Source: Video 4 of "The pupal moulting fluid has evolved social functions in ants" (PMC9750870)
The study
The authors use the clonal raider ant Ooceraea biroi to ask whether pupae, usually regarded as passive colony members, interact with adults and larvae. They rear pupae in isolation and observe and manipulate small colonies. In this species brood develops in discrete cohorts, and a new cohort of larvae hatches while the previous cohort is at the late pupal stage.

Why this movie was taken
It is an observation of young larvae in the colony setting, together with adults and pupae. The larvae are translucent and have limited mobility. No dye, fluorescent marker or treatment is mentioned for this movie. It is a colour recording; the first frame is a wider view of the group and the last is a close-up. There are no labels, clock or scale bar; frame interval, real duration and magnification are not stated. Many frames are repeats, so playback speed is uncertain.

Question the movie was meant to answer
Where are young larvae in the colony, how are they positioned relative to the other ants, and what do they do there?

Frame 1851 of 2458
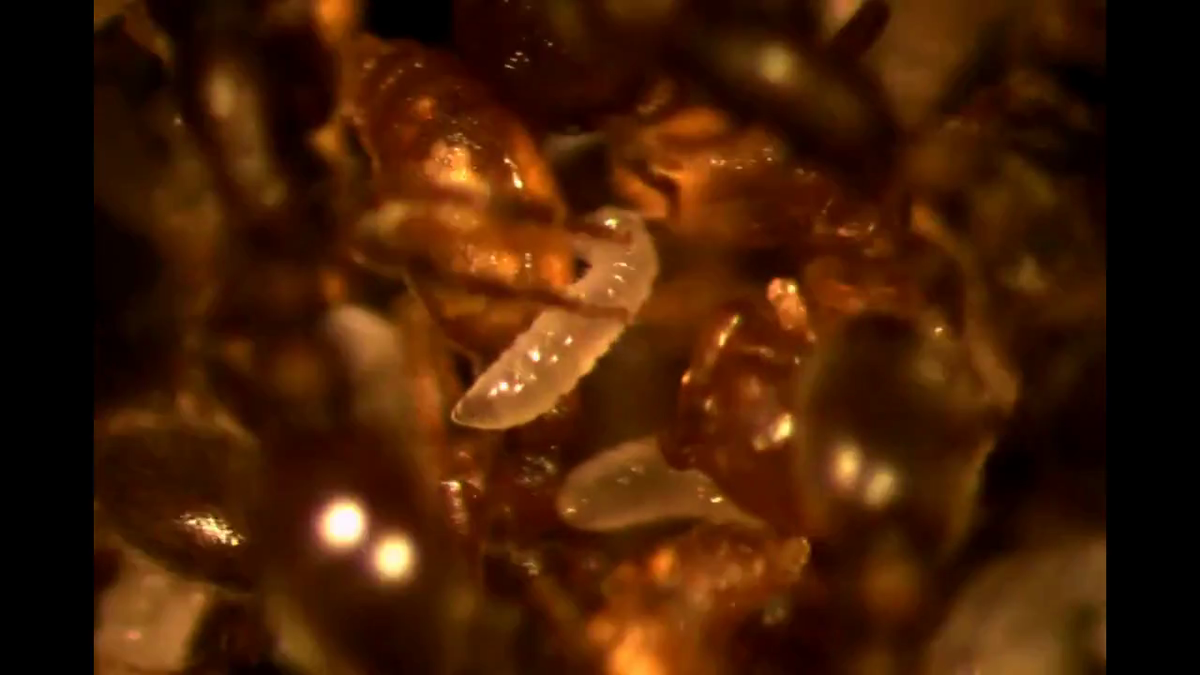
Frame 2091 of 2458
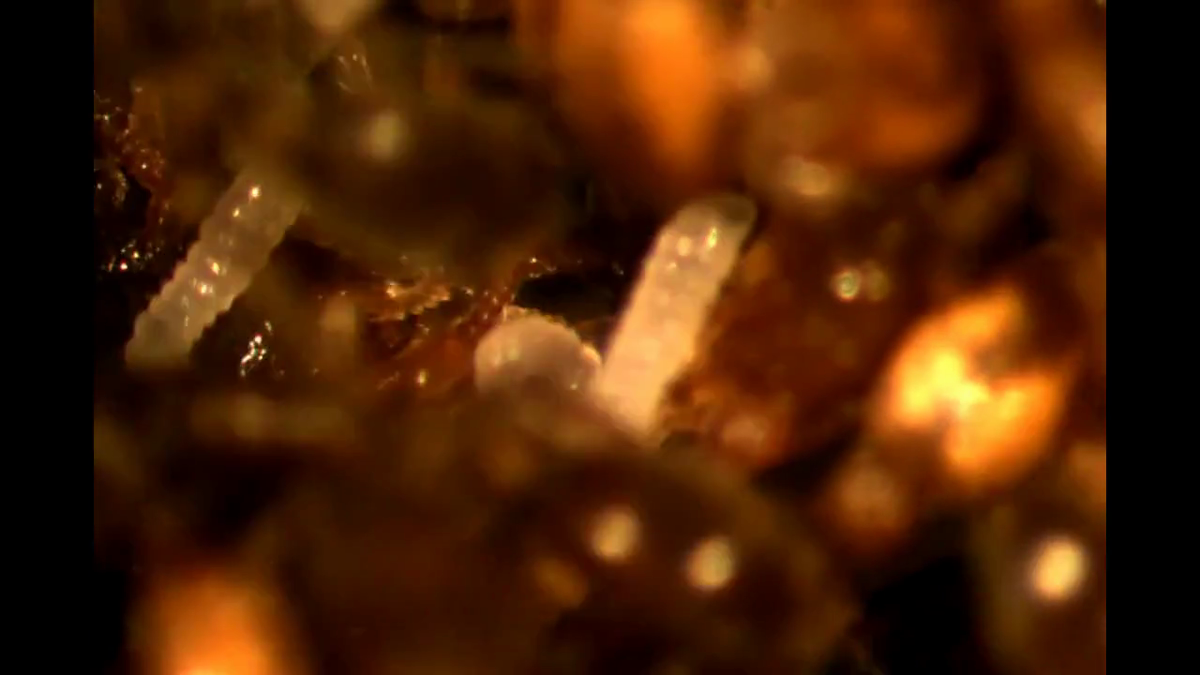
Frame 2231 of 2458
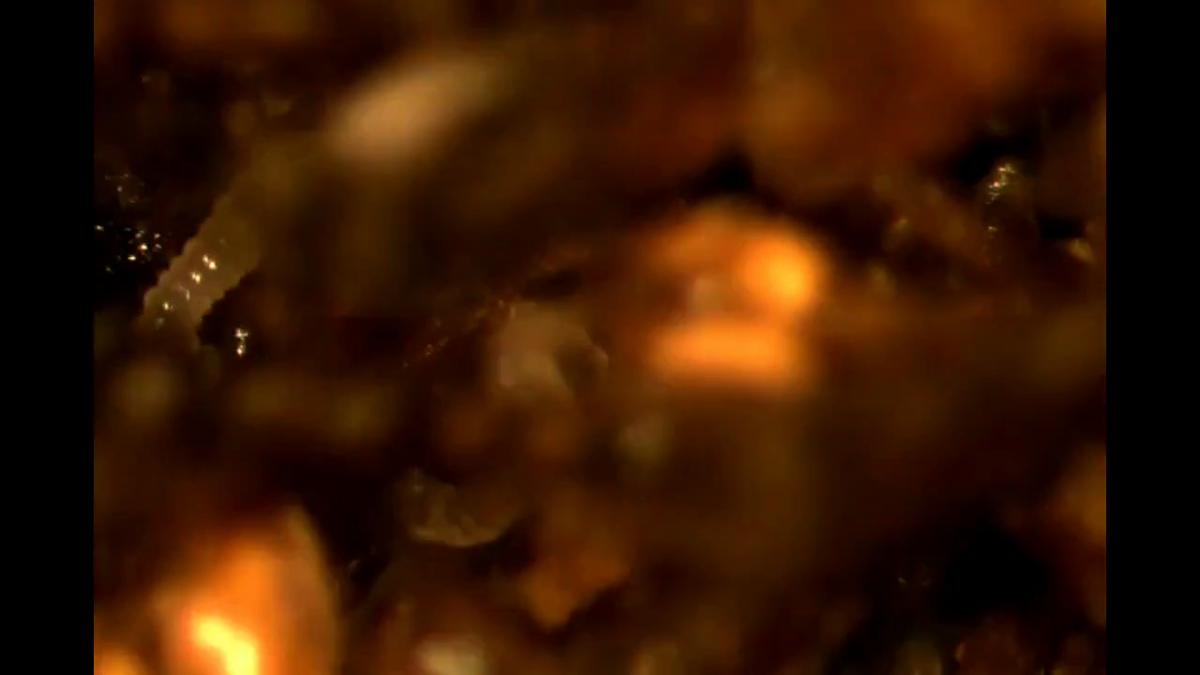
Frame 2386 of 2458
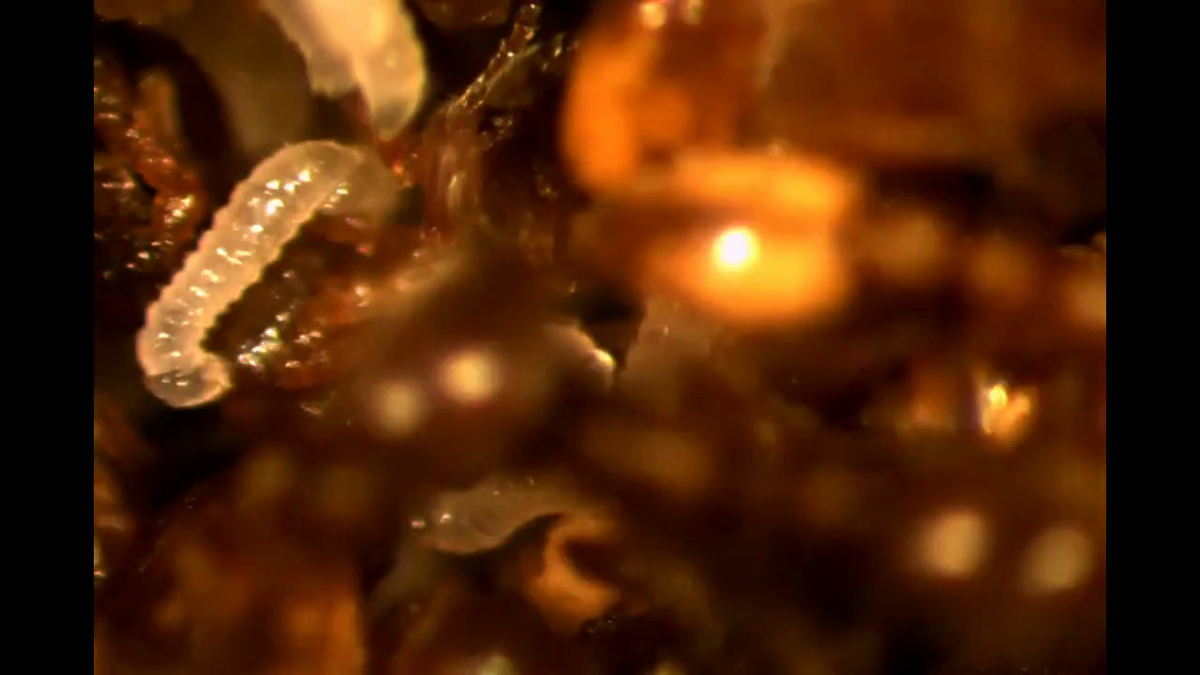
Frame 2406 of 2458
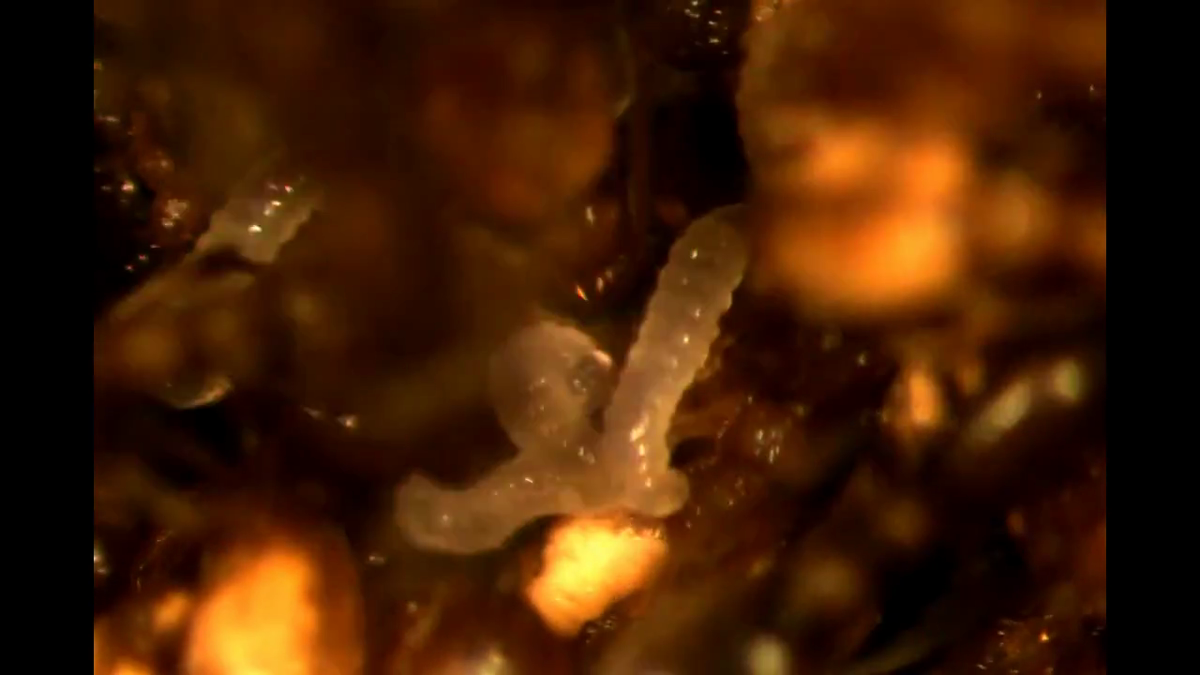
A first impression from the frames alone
Pale rim and bright blob on a pupa-like body next to the larva's tip: a fluid bead or an overlooked fourth larva. Seen: the rounded body has a pale translucent rim along one side ending in a bright soft blob, in the same place at 2091, 2105 and 2175, and the clear tip of the upright larva lies almost against that rim. The notes say no droplet is evident and do not explain this. Known: isolated pupae in this study carry droplets at the gaster tip. Inference: this could be secreted fluid within the larva's reach, or another larva draped around the gaster like the arc at 1266. An out-of-focus highlight is the main alternative.

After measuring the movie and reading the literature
Pale rim on ant pupa is probably a larva
In this one place, the pale edge and soft bright spot on a brown, pupa-like body are probably another young larva curled around it and slightly out of focus; nothing shows that they are a drop of fluid, but the larva was never seen clearly enough to be certain.

The object never lifts off, moves on its own or shows a head, and the decisive tests (focus stack, polarised light, blotting) cannot be run on a finished movie. What follows concerns one object at one site; its identity is inferred.

Young clonal raider ant larvae are pale and segmented, and adults lay them on late pupae, where they drink secreted fluid. The first reader saw a pale rim and bright blob on a rounded brown body near an upright larva's tip and asked whether it was fluid or another larva.

The feature is real. A colour test passed in 13 of 21 stored frames from 2086 to 2186. Five failures are veiled by a passing adult; three are soft, little veiled frames where the rim is visible by eye but weakly coloured. Colour is also imperfect as evidence because a brightly lit bare gaster gives a similar blue-to-red ratio. I therefore rely on form. Rim and blob make one continuous crescent. At 2146, as an adult passes, the bright core disappears but a pale rounded end remains, so the brightness is lighting and the pale end is an object. In three of three sharper later frames the outer edge is bumpy, with spacing like the neighbouring larva's but irregular. The neighbouring body and an end-on bare gaster have no such rim.

The best support is one matched case. At 1266 a pale arc with a soft blob hugs a gaster; by 1301 and 1331 it is plainly a segmented larva. The same gaster at 1186 and 1206 shows no crescent. This shows that a draped larva can make this picture here, not that the second object is one.

Fluid fits poorly: droplets in Video 2 are clear with a dark curved outline, and no meniscus is visible here, although blur limits that test. The main rival is pale pupal cuticle or exuvial space, since that space exists around late pupae and the rim shows no motion beyond drift. I put a larva at 0.72, cuticle or exuvial space at 0.16, fluid at 0.06 and highlight at 0.06.

Of four other movies opened, two show larvae on pupae: Video 1, the same colony view, and Video 6, other species. Larvae on pupae is exactly what Video 4 was published to show, and Extended Data Fig. 6a pictures it. The nearest known paper is the source itself. At most this adds one overlooked larva; attachment, feeding or contact with fluid by this object is untested.

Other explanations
1. Pale pupal case, exuvial space or gaster tip (0.16). For: exuvial space around melanised pupae (Extended Data Fig. 1d,e); the edge does not move relative to the scene. Against: two other bare bodies lack the rim; outer edge bumpy.
2. Secreted fluid bead (0.06). For: droplets form at the gaster tip in isolation. Against: droplets in Video 2 are clear, with a dark curved outline and point glints; here no meniscus is seen, though blur limits this; the paper says fluid is not readily observed in colonies.
3. Out-of-focus lamp highlight (0.06). For: the bright core vanishes at 2146 when an adult passes and bright bare gaster has a similar colour, so the bright core itself is probably lighting. Against: the pale crescent and rounded end remain.

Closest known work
PMC9750870 (opened): nearest known and the source itself; same colony, same arrangement of larvae on pupae; differs only in not singling out this object. Nothing is left as new beyond one possible extra larva. Not opened, search openings only: PMC3404993 (larval hairs and brood placement in Pheidole) and PMC13094243 (pupal presence and brood survival in pharaoh ants).

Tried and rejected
Blob drift against a fixed spot: shared drift, not discriminating. Colour as proof of larva: rejected, since 8 of 21 frames fail (3 of them little veiled) and bright bare gaster can look alike. Bump spacing as proof of segments: too irregular. Independent movement of the rim: outer edge near y 100 goes from x 730 at 2176 to 735 at 2406, within drift. The ring seen at 2421-2436 was not used because blurred adults overlie it. Meniscus: sought, not seen, but the region is blurred.

